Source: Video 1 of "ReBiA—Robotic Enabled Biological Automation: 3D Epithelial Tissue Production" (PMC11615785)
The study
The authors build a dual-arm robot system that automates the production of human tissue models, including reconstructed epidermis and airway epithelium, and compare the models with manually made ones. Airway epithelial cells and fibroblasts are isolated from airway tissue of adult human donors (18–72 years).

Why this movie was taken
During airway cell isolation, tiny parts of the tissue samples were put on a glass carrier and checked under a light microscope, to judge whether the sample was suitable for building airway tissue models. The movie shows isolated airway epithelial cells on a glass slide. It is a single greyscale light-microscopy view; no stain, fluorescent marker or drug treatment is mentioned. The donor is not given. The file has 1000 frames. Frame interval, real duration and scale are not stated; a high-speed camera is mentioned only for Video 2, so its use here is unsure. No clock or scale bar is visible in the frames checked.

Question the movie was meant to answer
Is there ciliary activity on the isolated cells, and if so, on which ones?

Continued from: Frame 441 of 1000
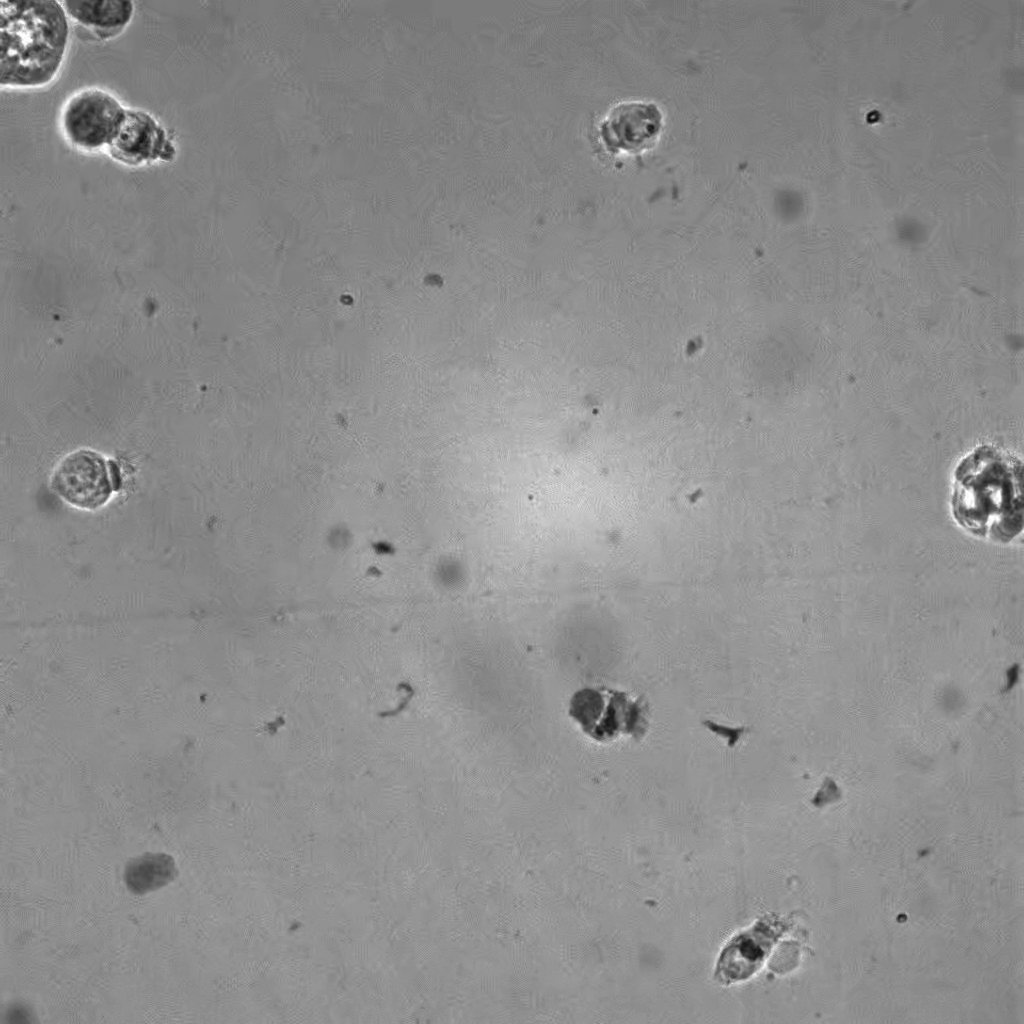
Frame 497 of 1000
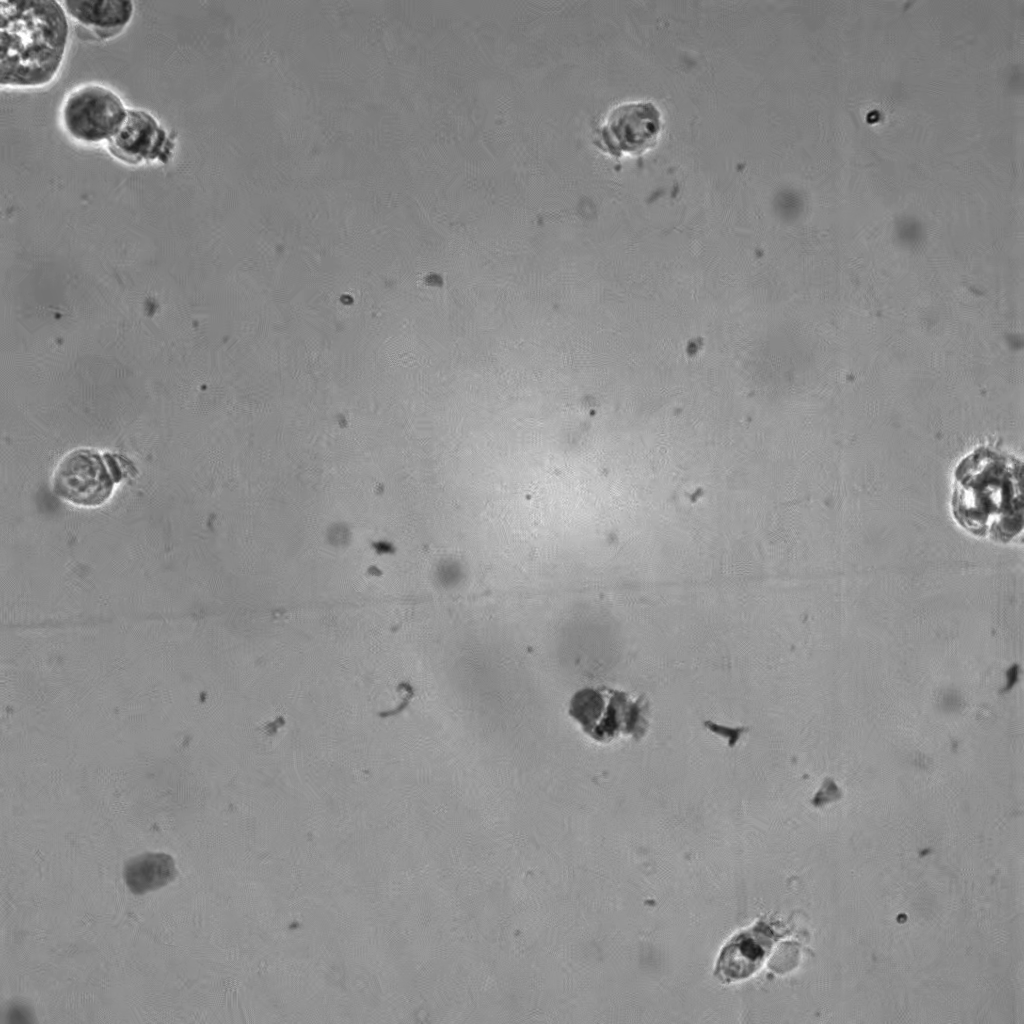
The inner cell keeps swinging slowly round its tufted partner, at much the same pace as before, and both cells are probably still beating. The inner cell moves a little farther in the same direction while the outer stays almost in place, and its pale inner spot shifts, consistent with rolling. Its edge still trembles about every 23 frames, faster than the outer cell's tuft, so it has its own ciliary rhythm. A smooth, pale crescent stands out along the outer cell's lower margin. Its continuous edge looks more like a membrane bleb or thin cytoplasmic fold than cilia, although tilt or focus may have exposed it.

The oval cell's tuft goes from spread wisps to a gathered brush angled to one side. Its body turns slightly with the tuft, so its cilia are probably still bending and pushing it.

The upper midline and elongated cells' one-sided fringes also rearrange on nearly still bodies, strengthening both candidates. The large cell at the field's edge shows fine projections on one margin that shift from frame to frame; they are probably cilia, though mucus remains possible. The dark cluster still shows no clear stroke.

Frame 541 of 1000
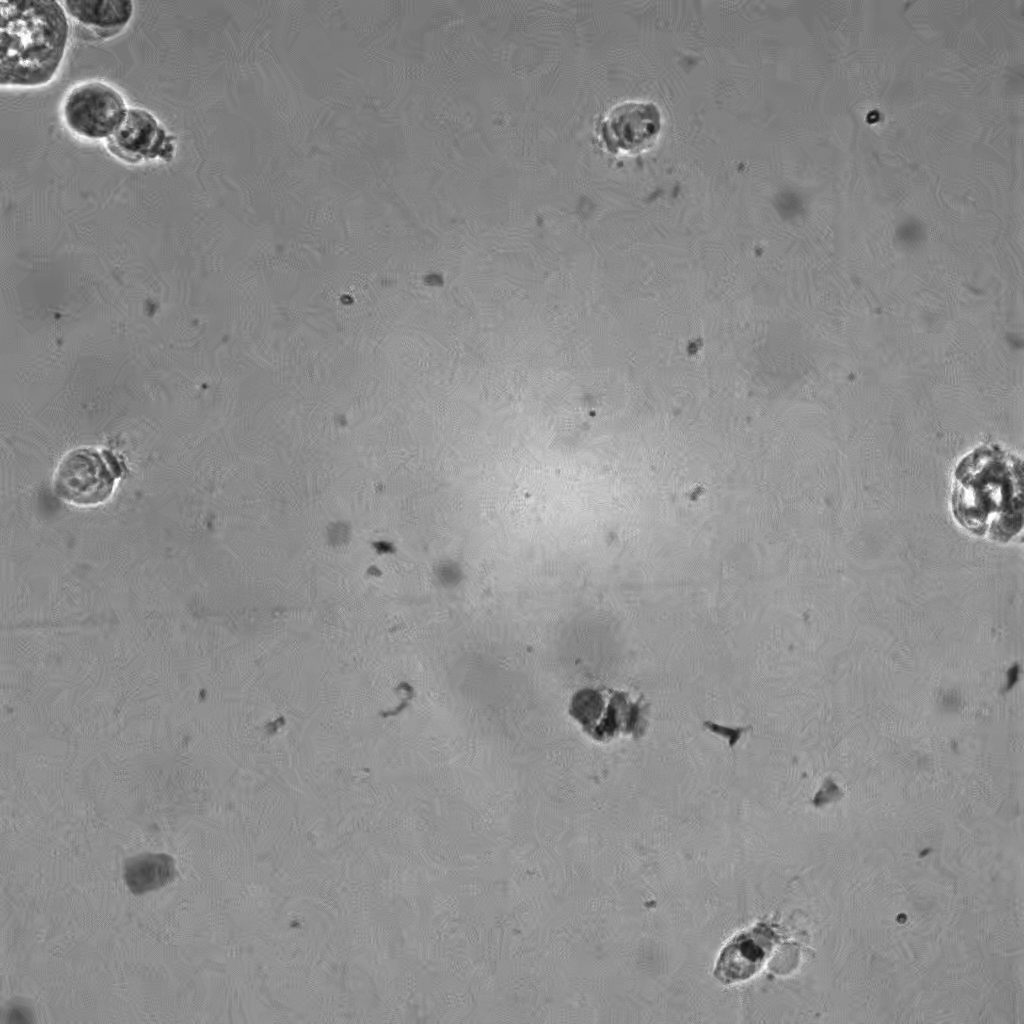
The oval cell is still beating. Its cilia go from a gathered brush angled to one side, through spread and faint wisps, to a short tuft, a little over half of its usual cycle, while the apical band and body barely move. Such redirection on a steady base fits bending axonemes better than whole-cell tilt.

The inner cell of the pair keeps turning at its usual slow pace, with the same quick trembling of its edge, while its partner's tuft still changes outline. The pale crescent persists as a continuous border along the outer cell, looking somewhat wider and more textured. Its persistence favours a bleb or thin cytoplasmic fold over cilia.

The upper midline cell's reaching wisps now lie closer to its body as its fringe swings across, again suggesting mobile cilia. The edge cell's projections are less distinct, but coarser compression makes that change unreliable. The dark cluster still shows no clear stroke.

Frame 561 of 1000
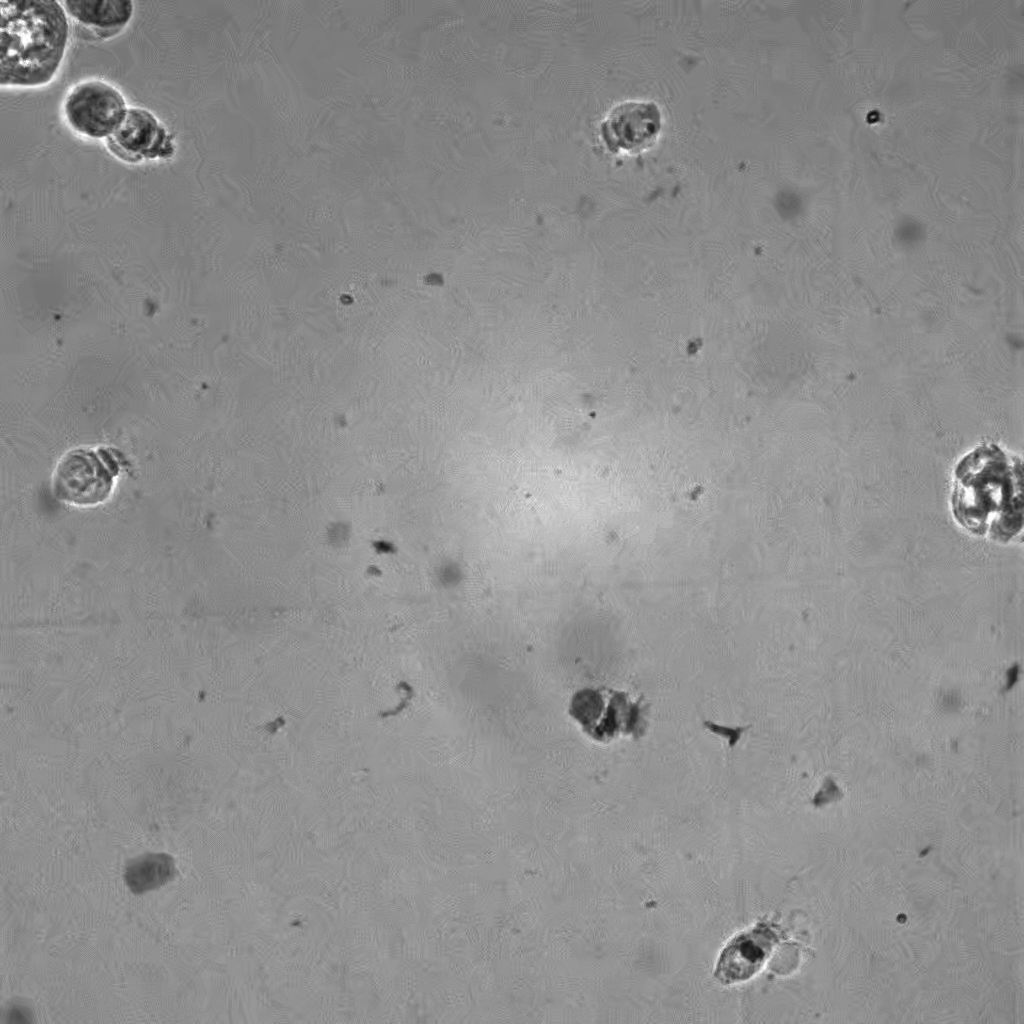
The oval cell is still beating, and part of a stroke can be followed here. Its cilia start as spread wisps on the far side of the dark apical band, become faint, and then gather into a curved brush swept to one side. The sweep runs smoothly over about a quarter of the cell's 74-frame cycle, while the cell body and nearby debris stay in place. A sweep of the whole tuft from a fixed base suggests that many axonemes are bending in a similar direction, as neighbouring cilia often do when coupled by fluid. Whether this is the power or the recovery stroke is not clear.

The inner cell of the pair moves only a little because the interval is short; its pace is no slower than before, and the outer cell's position barely changes. The crescent along the outer cell now looks smoother, with a clearer double contour around a pale interior. That further supports a bleb or thin cytoplasmic fold, although focus or compression could sharpen it.

The elongated cell's wisps spread slightly, which adds little. The dark cluster still shows no clear stroke.

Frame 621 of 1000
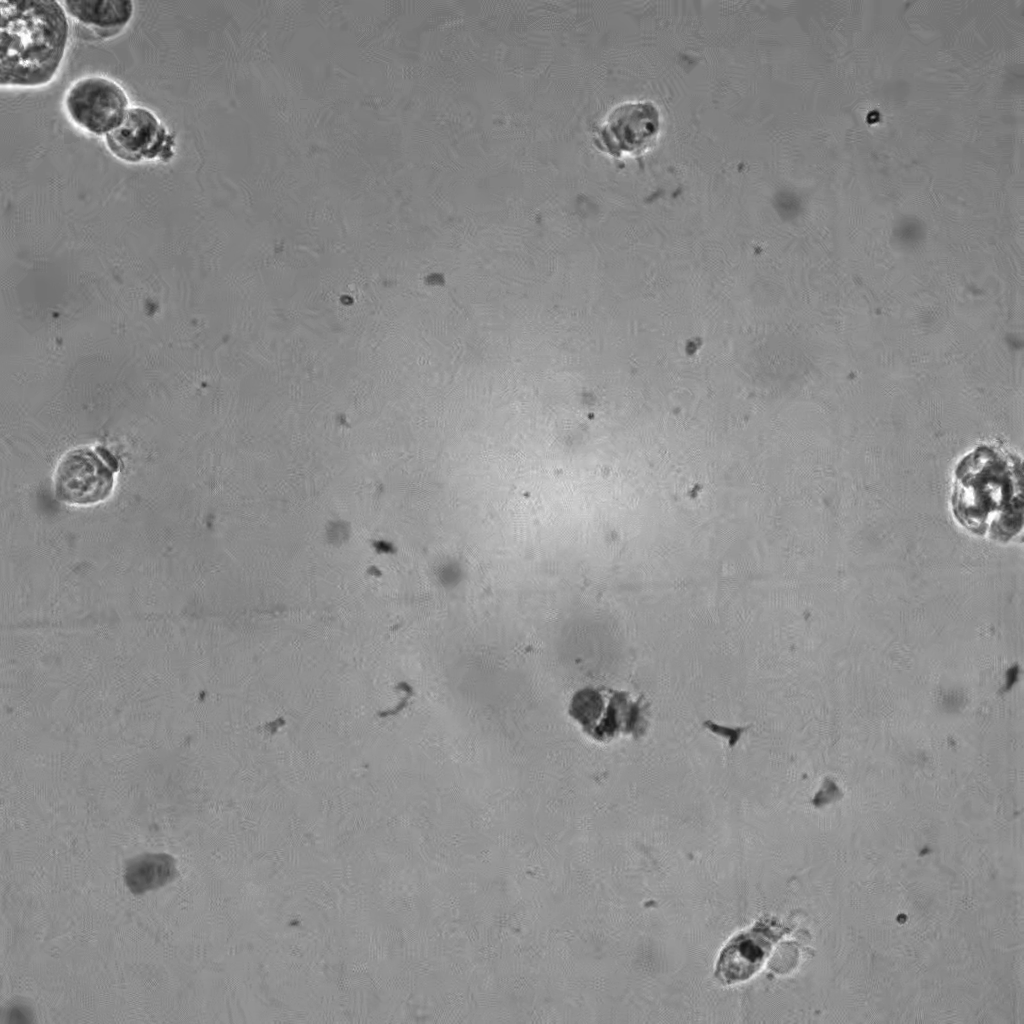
The inner cell of the pair keeps rolling round its partner at a steady slow pace, its edge still trembling about every 23 frames. The outer cell stays almost in place, and its tuft shortens into separate clumps, so both cells may be adding thrust.

The outer cell's crescent changes most. Its narrow, clear-walled band gradually becomes a broader, greyer and more granular lobe under a smooth outline continuous with the cell. This favours a bleb over a thin fold: in other cells, blebs start as membrane lifted off the cortex and can later fill with cytoplasm and regain actin. A roll bringing more of the lobe into focus could look similar.

The oval cell's cilia leave their curved sweep, spread, and end as faint wisps above a still-dark apical band, most of one beat, with only a slight pivot of the body. The upper midline cell's wisps again reach outward as part of a slow, regular swing, though its internal contents also shift, so a small roll may contribute. The dark cluster still shows no clear stroke.

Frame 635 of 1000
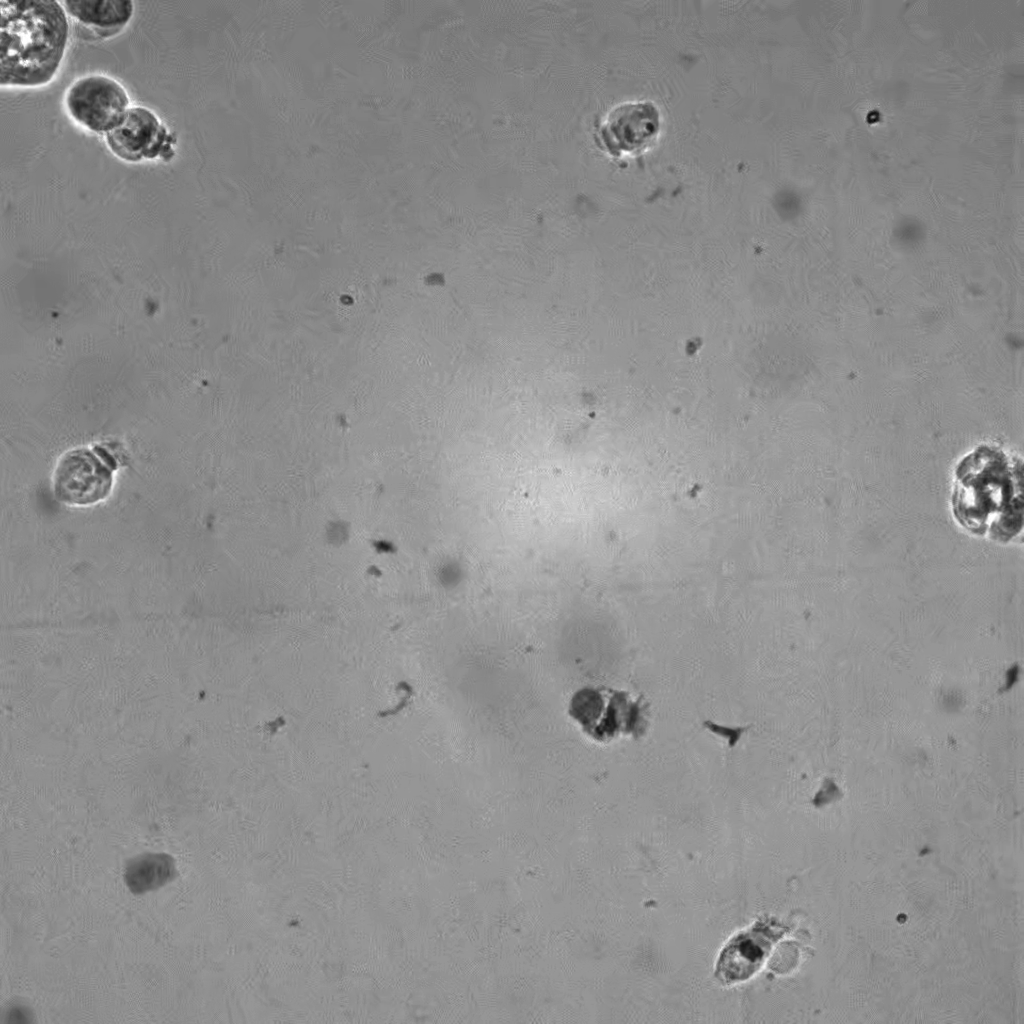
The inner cell of the pair edges a little farther past the large stationary neighbour, its contents shift again, and the outer cell barely moves. Over so short an interval that is its usual pace. The outer cell's clumped tuft keeps nearly the same outline, so the continuing turn is the main sign of thrust here, and weak local flow would look similar.

The outer cell's lower lobe stays broad and greyish, still bounded inside by a thin pale line. A bleb filling with cytoplasm and a small roll exposing more of a fixed lobe both remain possible.

The oval cell's faint wisps gather into a denser tuft leaning to one side, while the dark apical band and body hold still, which fits continued axonemal bending. The upper midline cell's fringe changes little, and the dark cluster still shows no clear stroke.

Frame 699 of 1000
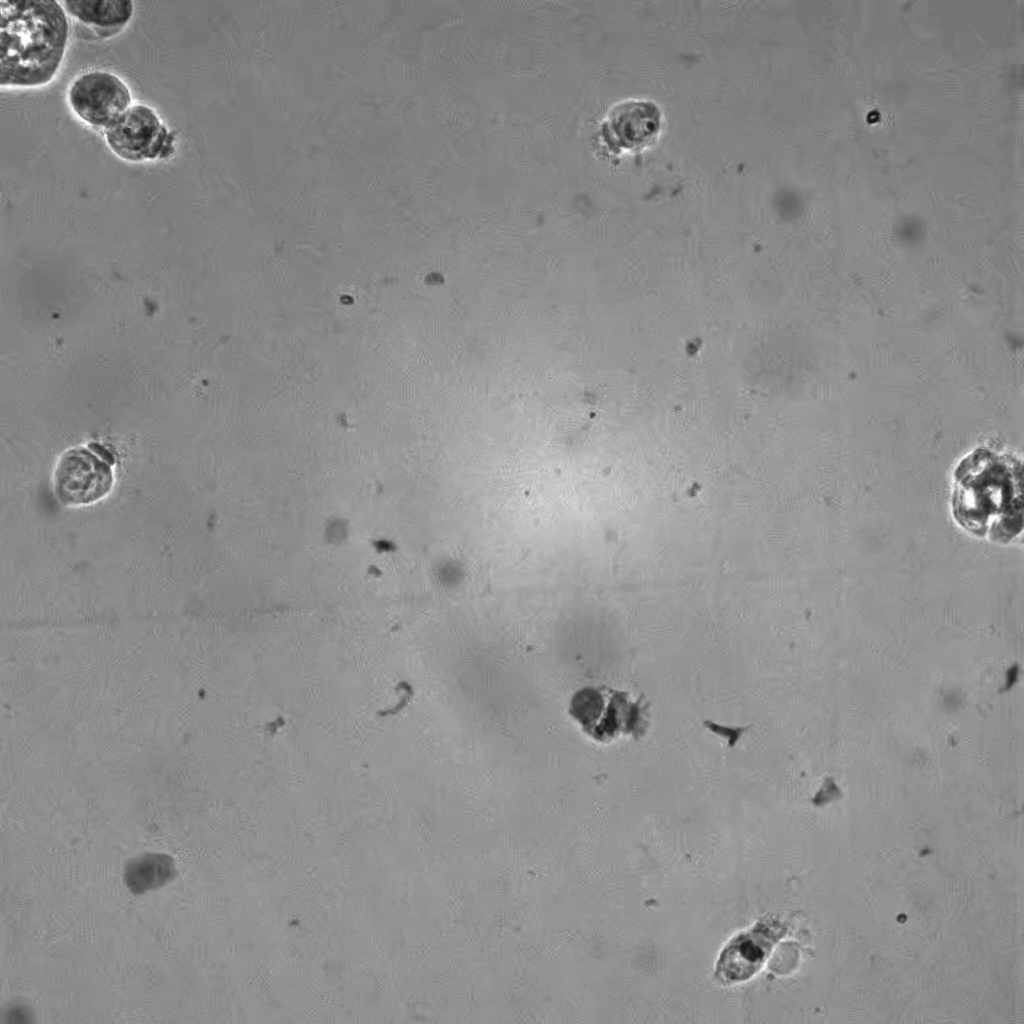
The inner cell of the pair keeps turning slowly about its partner. It swings farther the same way, while the outer cell stays nearly in place and its tuft shifts between clumped and more compact outlines. The inner cell passes alongside the large stationary neighbour without closing the gap, so this is rotation about the outer cell, not attraction or migration. Faint, short spikes now begin to show on the inner cell's free margin, perhaps its cilia rolling into focus. A thin strand also appears in the notch between the two cells.

The outer cell's lower lobe loses its inner line and merges into a granular margin continuous with the cell. The change has run one way, from clear crescent to granular margin, so it could be a bleb filling with cytoplasm or a slow roll bringing the body over it.

The oval cell's leaning tuft spreads, becomes faint, then ends short and close to its apical band, consistent with continued axonemal bending. The upper midline cell's fringe breaks into finer wisps, but its contents shift too, so a small roll may contribute. The dark cluster still shows no clear stroke.

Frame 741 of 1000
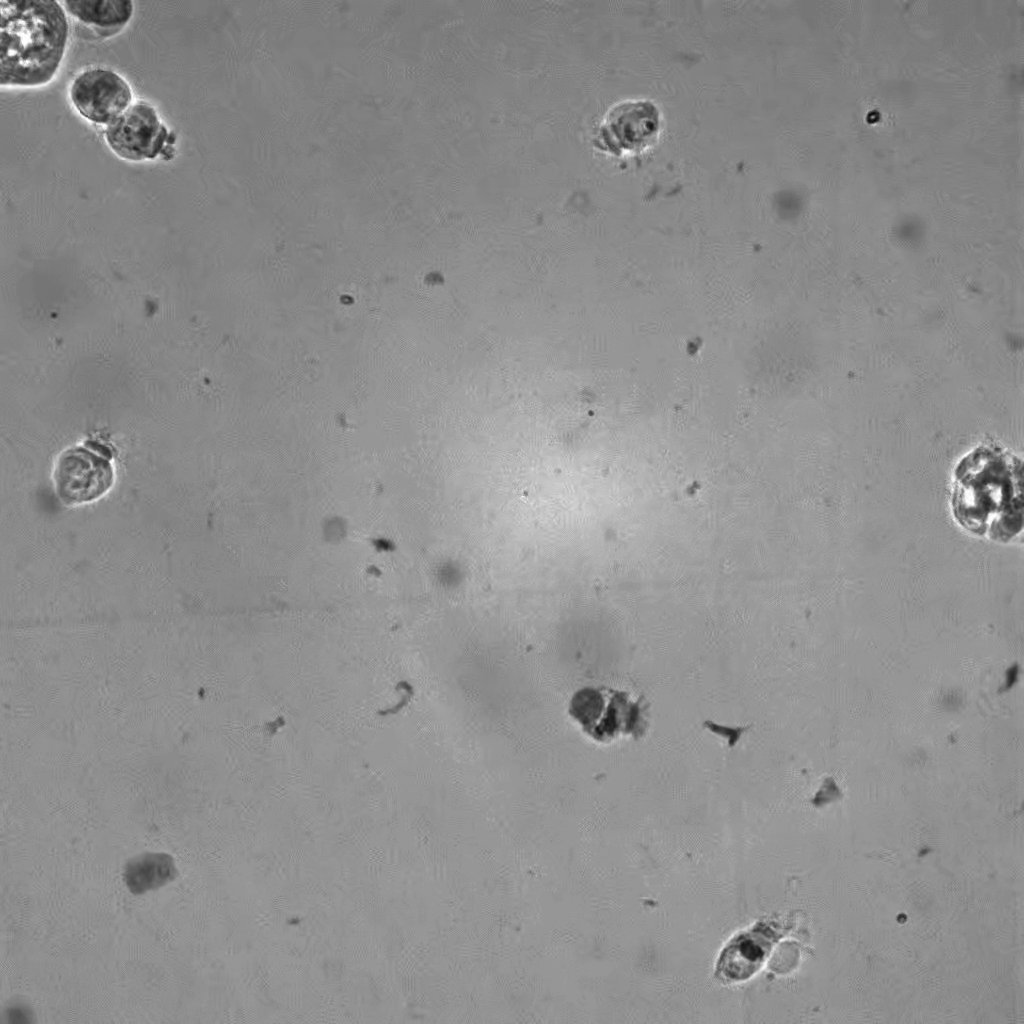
The inner cell of the pair swings a little farther past the large stationary neighbour, and the short, faint spikes on its free margin persist, as cilia rolling into focus would. The outer cell stays almost in place while its tuft regroups into separate clumps. Round dark inclusions and the pale line below the tuft now stand out in the outer cell. The line sharply sets off the dark apical cap, so a small roll or focus change has probably brought this polarised interior into clearer view. Faint wisps still show in the notch between the partners; their position at the junction suits a mucus or membrane strand better than an apical row of cilia, but this is a guess.

The oval cell's cilia leave their short tuft, fan to one side, regroup and end more upright above the steady apical band, consistent with continued axonemal bending and no obvious loss of activity. The upper midline cell's fringe regroups only slightly, and the dark cluster still shows no clear stroke.

